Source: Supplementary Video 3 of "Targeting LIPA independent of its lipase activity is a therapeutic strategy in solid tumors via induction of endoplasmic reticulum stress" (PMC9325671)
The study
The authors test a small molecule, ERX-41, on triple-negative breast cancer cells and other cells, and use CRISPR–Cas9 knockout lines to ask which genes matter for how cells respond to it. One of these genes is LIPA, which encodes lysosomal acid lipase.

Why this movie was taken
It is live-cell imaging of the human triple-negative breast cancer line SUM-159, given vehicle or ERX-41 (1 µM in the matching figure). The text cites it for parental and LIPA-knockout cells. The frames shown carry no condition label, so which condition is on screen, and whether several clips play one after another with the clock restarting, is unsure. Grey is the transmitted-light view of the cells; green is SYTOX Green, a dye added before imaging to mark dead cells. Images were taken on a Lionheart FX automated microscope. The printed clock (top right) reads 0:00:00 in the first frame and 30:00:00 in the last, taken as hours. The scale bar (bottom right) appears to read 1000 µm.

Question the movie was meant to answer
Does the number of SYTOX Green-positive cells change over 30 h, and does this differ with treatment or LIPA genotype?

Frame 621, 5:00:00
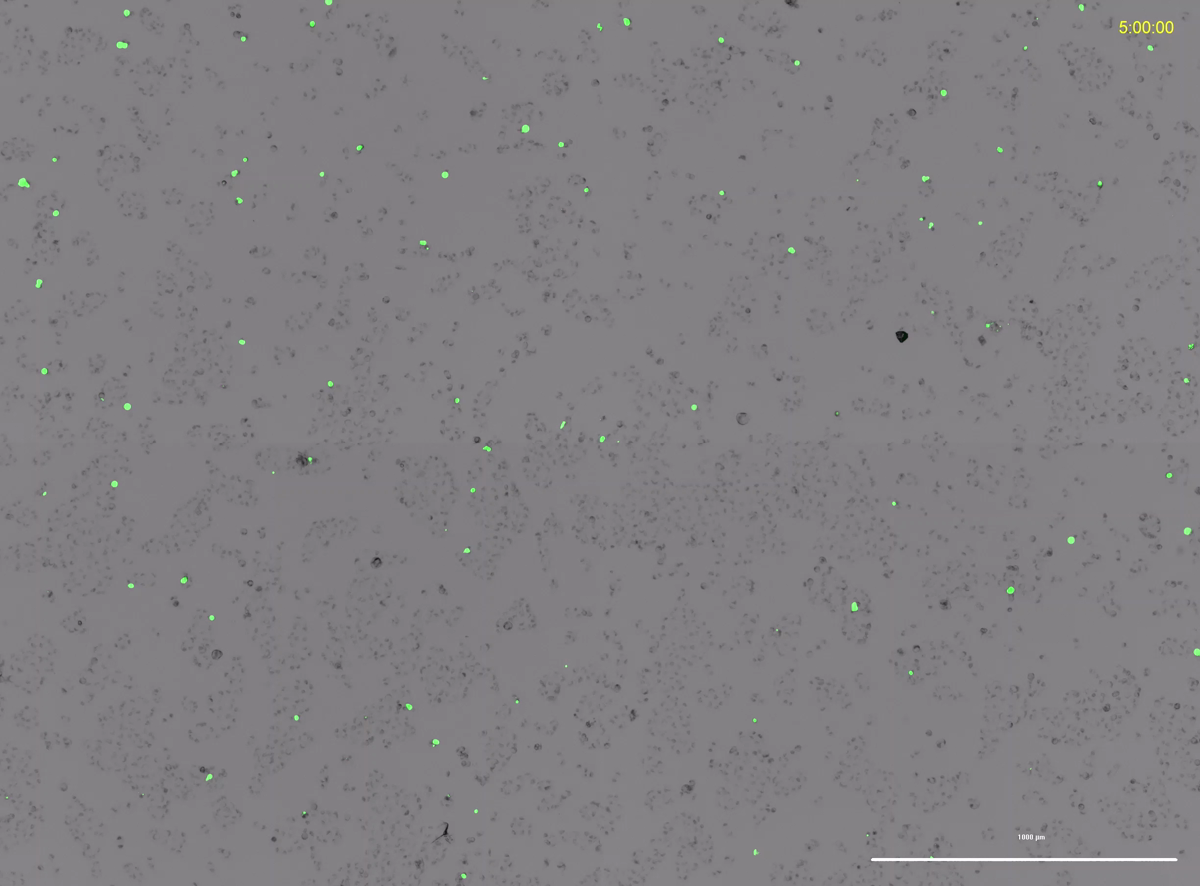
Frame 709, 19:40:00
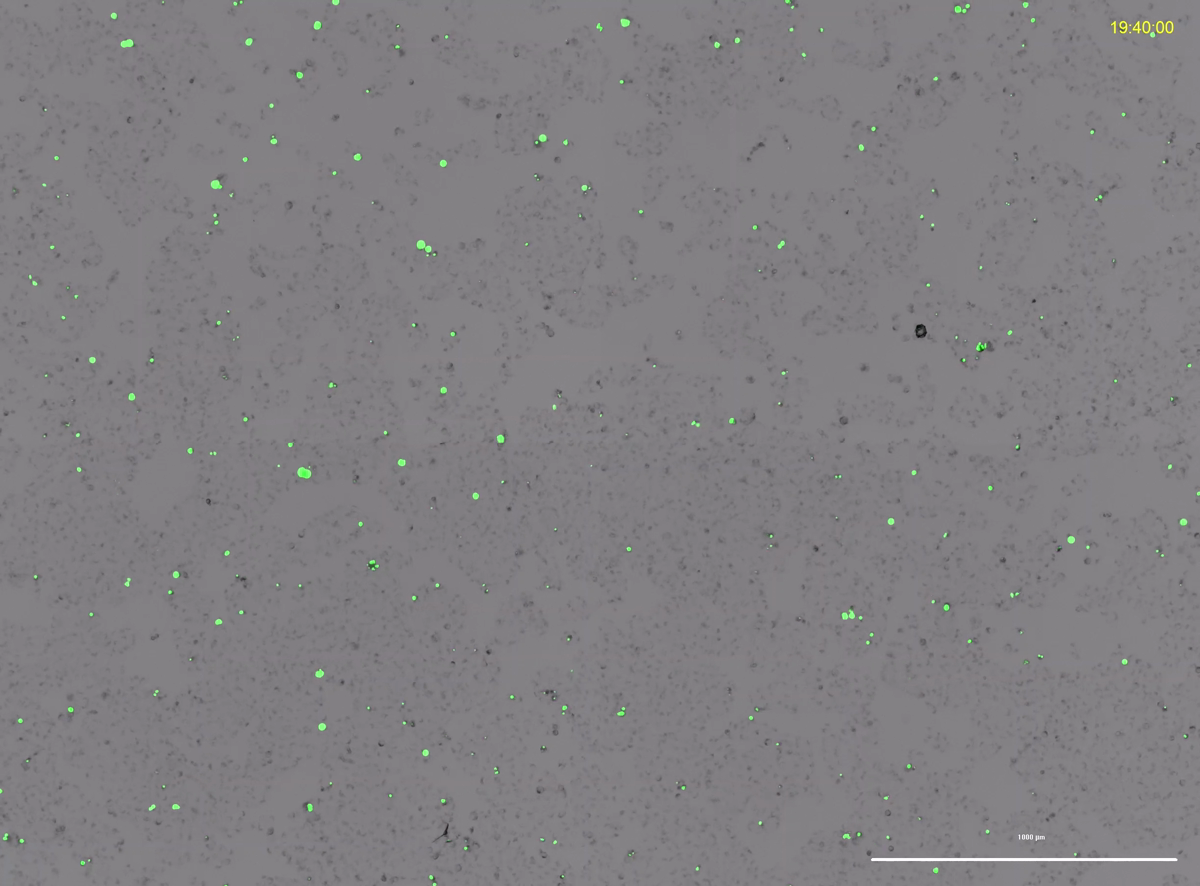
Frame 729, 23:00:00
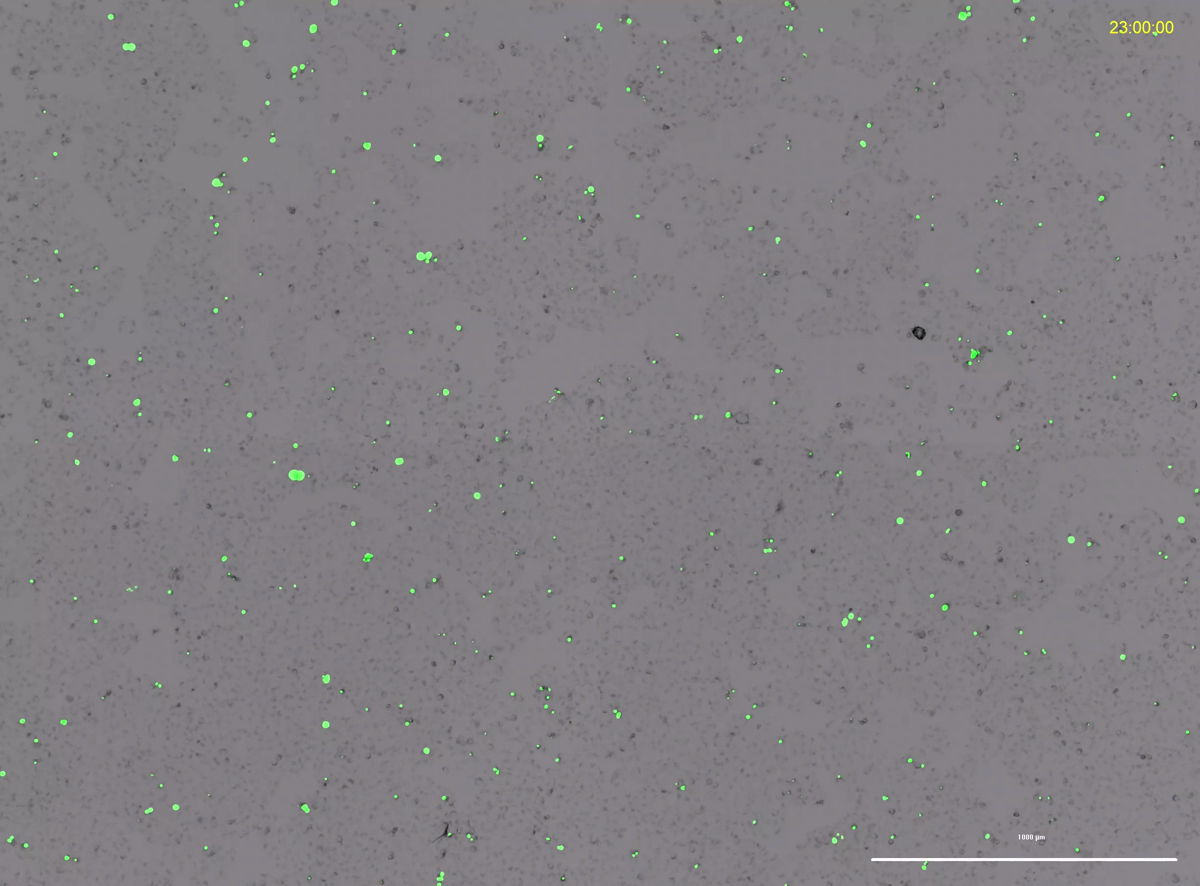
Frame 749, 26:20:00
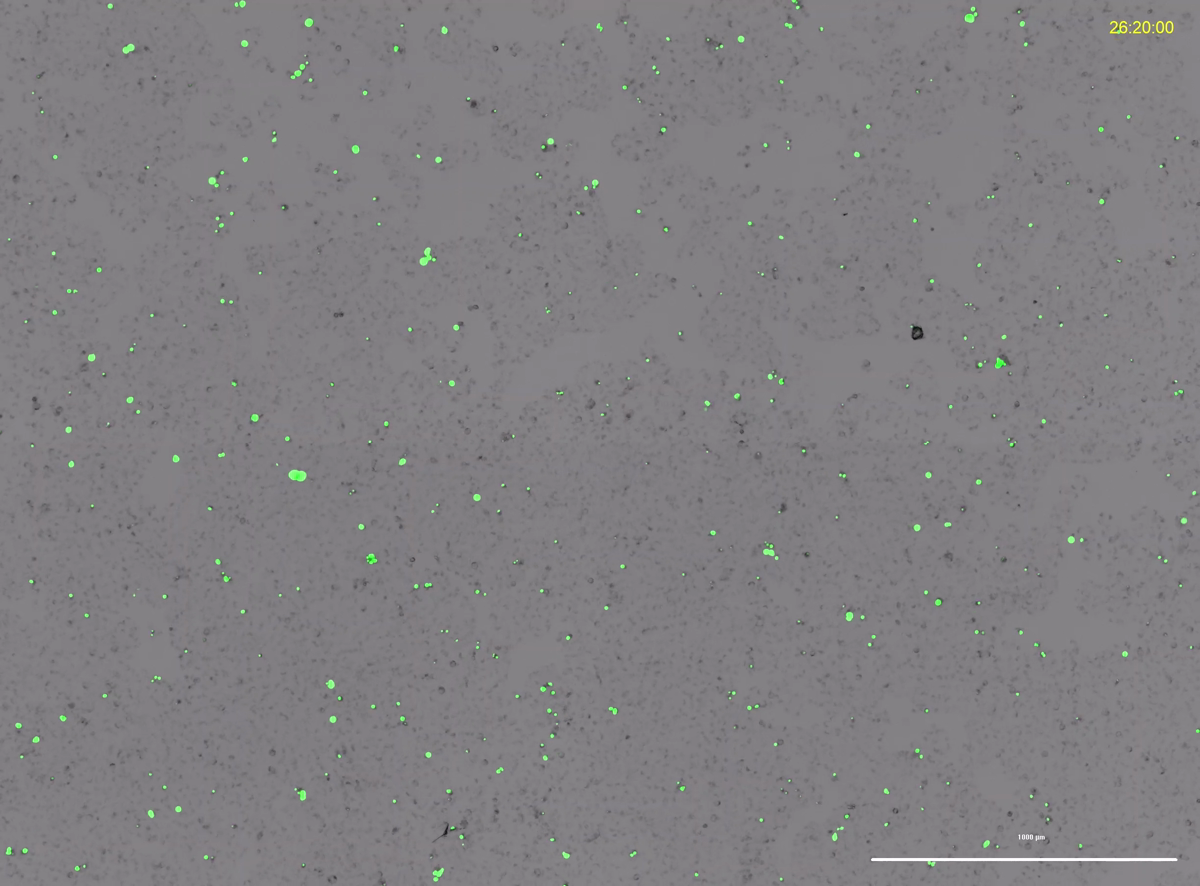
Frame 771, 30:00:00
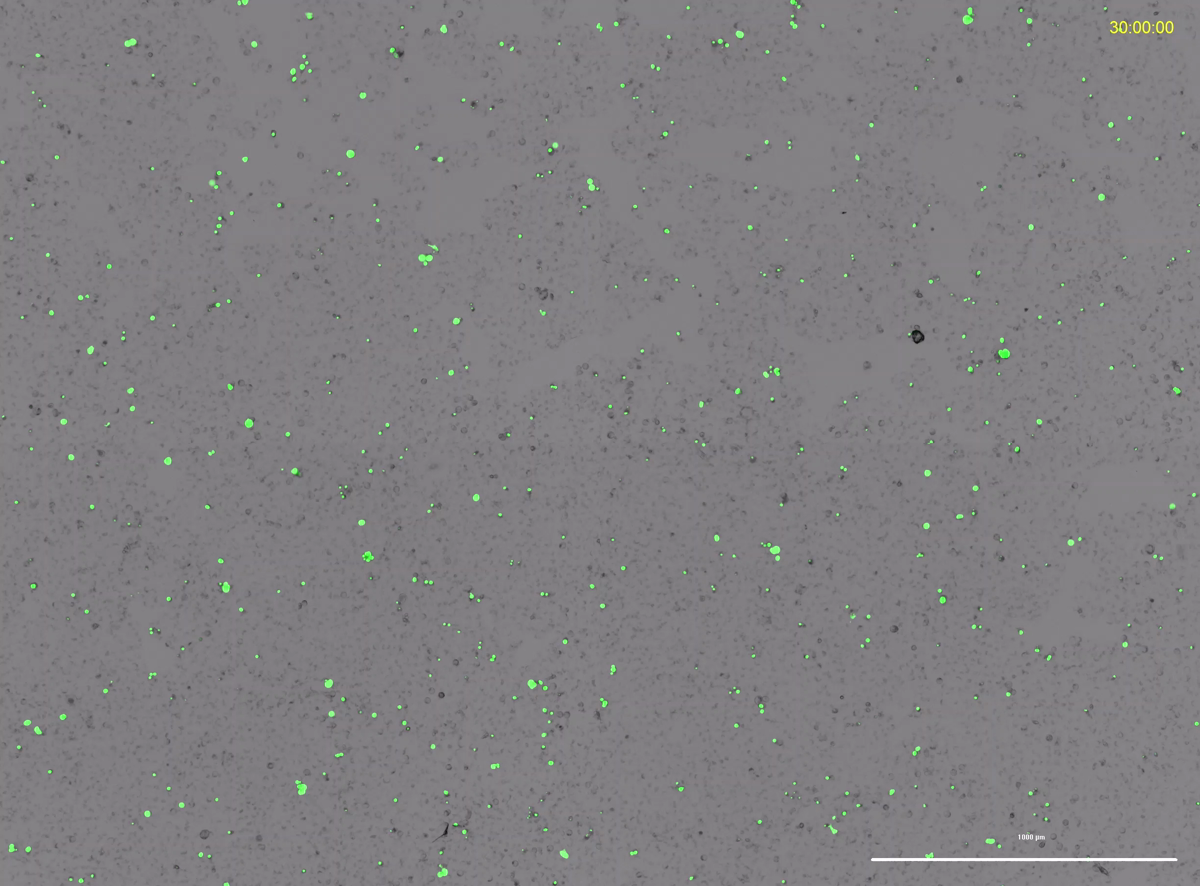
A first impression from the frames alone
A corpse in a cell-free gap stays put for about 25 h, a built-in control for neighbours moving corpses. A large round positive in an open gap stays essentially fixed from before 5 h until about 26 h, then looks smaller at 30 h. In the same clip, a positive cluster among living cells to its left creeps downward by several tens of micrometres and has dwindled to small specks by 30 h. Medium flow should disturb both. The contrast therefore supports crawling cells, rather than currents, as the force that moves and breaks up dead material. One gap corpse is weak evidence and it may simply be stuck.

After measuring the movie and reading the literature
Still corpse not in a gap; weak control
One dead cell does stay put for about 26 hours, but it is not in a cell-free gap and stays put even when living cells crowd it, so it is probably just stuck; tracking all the dead cells gives modest evidence that living cells, not currents, move them.

First, what cannot be settled here. There are no beads and no motility or uptake inhibitors, and no dead cell in the parental ERX-41 clip was trackable from the first hour, so cause is inferred. There is one field per condition.

When a cell dies in a dish, its remains may drift in the medium, stick to the plastic, or be pushed by living neighbours. The first reader proposed that one dead cell lying still in an empty gap, beside a moving cluster among living cells, separates these.

Title cards confirm the clip is LIPA-knockout SUM-159 with ERX-41. The dead cell is very still: within about 12 um for nearly 28 h, second least mobile of 48 long-lived corpses. The cluster creeps down about 30 um and dwindles, after first doubling by gathering material. But the still corpse is not in a bare gap: at 9 of 9 times tested cell material lay 10-23 um away, and its wider surroundings went from average to crowded. It stayed still, as a stuck corpse would. Close crowding came only in the last hours, when it shifted slightly. The contrast does not separate neighbours from currents.

Tracking every corpse gives modest support for the wider idea. In three clips with surviving cells the median corpse moves 14-21 um in 3 h; in parental ERX-41, 2 um. Motion there starts equal to vehicle (10.4 and 10.7 um) and then collapses, as unlabelled cells freeze. Followed individually, 23 of 35 corpses slow there, against 7 of 26, 19 of 57 and 9 of 27 elsewhere. A new local test agrees weakly: corpses move more when their surroundings change more in 64 of 98, 523 of 719, 84 of 127 and 99 of 142 tracks. Distant corpses share no direction.

Evidence against: 12 of 35 did not slow; 25 of 44 early parental ERX-41 corpses were already still, so these cells may die attached; within-track correlations with activity are only 0.09-0.18 and partly circular; density within a track has no effect. I therefore put contact with living cells as the main mover at 65%, for the three SUM-159 clips with surviving cells only. Break-up by neighbours is untested. In the MDA-MB-231 movie whole-field drift confounds a similar fall; HMEC was not tracked.

The paper counts dead cells only; its text, Figs. 1k-m and 4g,h and Extended Data Fig. 1f show no corpse movement. The nearest known work has Dictyostelium carry beads that otherwise stay put, with 20 of 44 contacts leaving the bead behind. This is a flawed single control for an ordinary process; the motion collapse is the only part worth a follow-up.

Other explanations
1. This corpse is adhered to plastic. For: immobile while cover within 85 um rises from the 40-46th to the 64-98th percentile. Against: cover within 46 um rises only in the last hours, when it does shift 1-2 px. 75%.

2. Medium currents move corpses. For: field drift in the first 3-h window (49, -31 um MDA-MB-231 vehicle; 11.8, -6.5 um KO vehicle), and long-range cosine 0.1 in MDA-MB-231 ERX-41. Against: no shared long-range direction in SUM-159 clips. As main mover there: 10%. Local eddies smaller than about 65 um were not excluded: pairs closer than that have cosine 0.11-0.20 in WT vehicle and KO ERX-41, on 14 and 41 pairs, which shared pushing would also give.

3. ERX-41-killed parental cells stay attached, so stillness is not from neighbours stopping. For: 25 of 44 early corpses already under 5 um per 3 h, against 7 of 58 in WT vehicle. Against: first-5-h motion equals vehicle; 23 of 35 slow later. Contributing: 60%.

4. Tracking jitter or swaps. Against: WT ERX-41 20-min step is 0.7 um versus 3.8-5.6 um elsewhere, so noise is small; swaps in crowds may still inflate links. Main cause: 10%.

5. Cluster loss by engulfment, dye loss, nuclear breakdown or separation: cannot tell.

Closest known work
Nearest: PMC6364505 (opened). Crawling Dictyostelium drag 15 um beads; beads stay still unless touched; 24 of 44 contacts carry the bead off, the rest leave it in place; a no-cell control is still. Same: passive objects moved by contact with crawling cells, many contacts failing. Differs: amoebae and beads. Left as new: only the same kind of behaviour, less directly shown, for dead human tumour cells, with motion lost when the population dies.

PMC3312890 (opened): astrocytes gather and engulf corpses, and a neuron can pull a corpse, in time-lapse culture. Differs: cell type, active collecting.

PMC11116446 (abstract only): theory of a passive colloid spread by collisions with active particles. PMC5712531 and PMC13522565 (abstracts only): engulfment by non-professional phagocytes and epithelia.

No paper measuring SYTOX-positive tumour corpse motion against neighbour activity appeared in 10 searches, a limited search.

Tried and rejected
Gap corpse as low-density control: rejected. Corpse size: long-track excursion unrelated to area in both KO clips (rho 0.07, 0.00), though area and motion do correlate in WT ERX-41 windows (rho 0.27). Corpse age: flat in KO ERX-41 (13.6-14.9 um). Cell density: weak between tracks in SUM-159 clips with living cells (rho 0.20, 0.28, 0.29), absent within tracks. Pre-drug corpses in WT ERX-41: none to test. A third corpse of similar size (1186, 532) drifts by several px, showing how one corpse can mislead. Window-level p-values not relied on, as windows of one track are not independent. One field per condition; density not compared between genotypes because faint WT cells are under-detected.

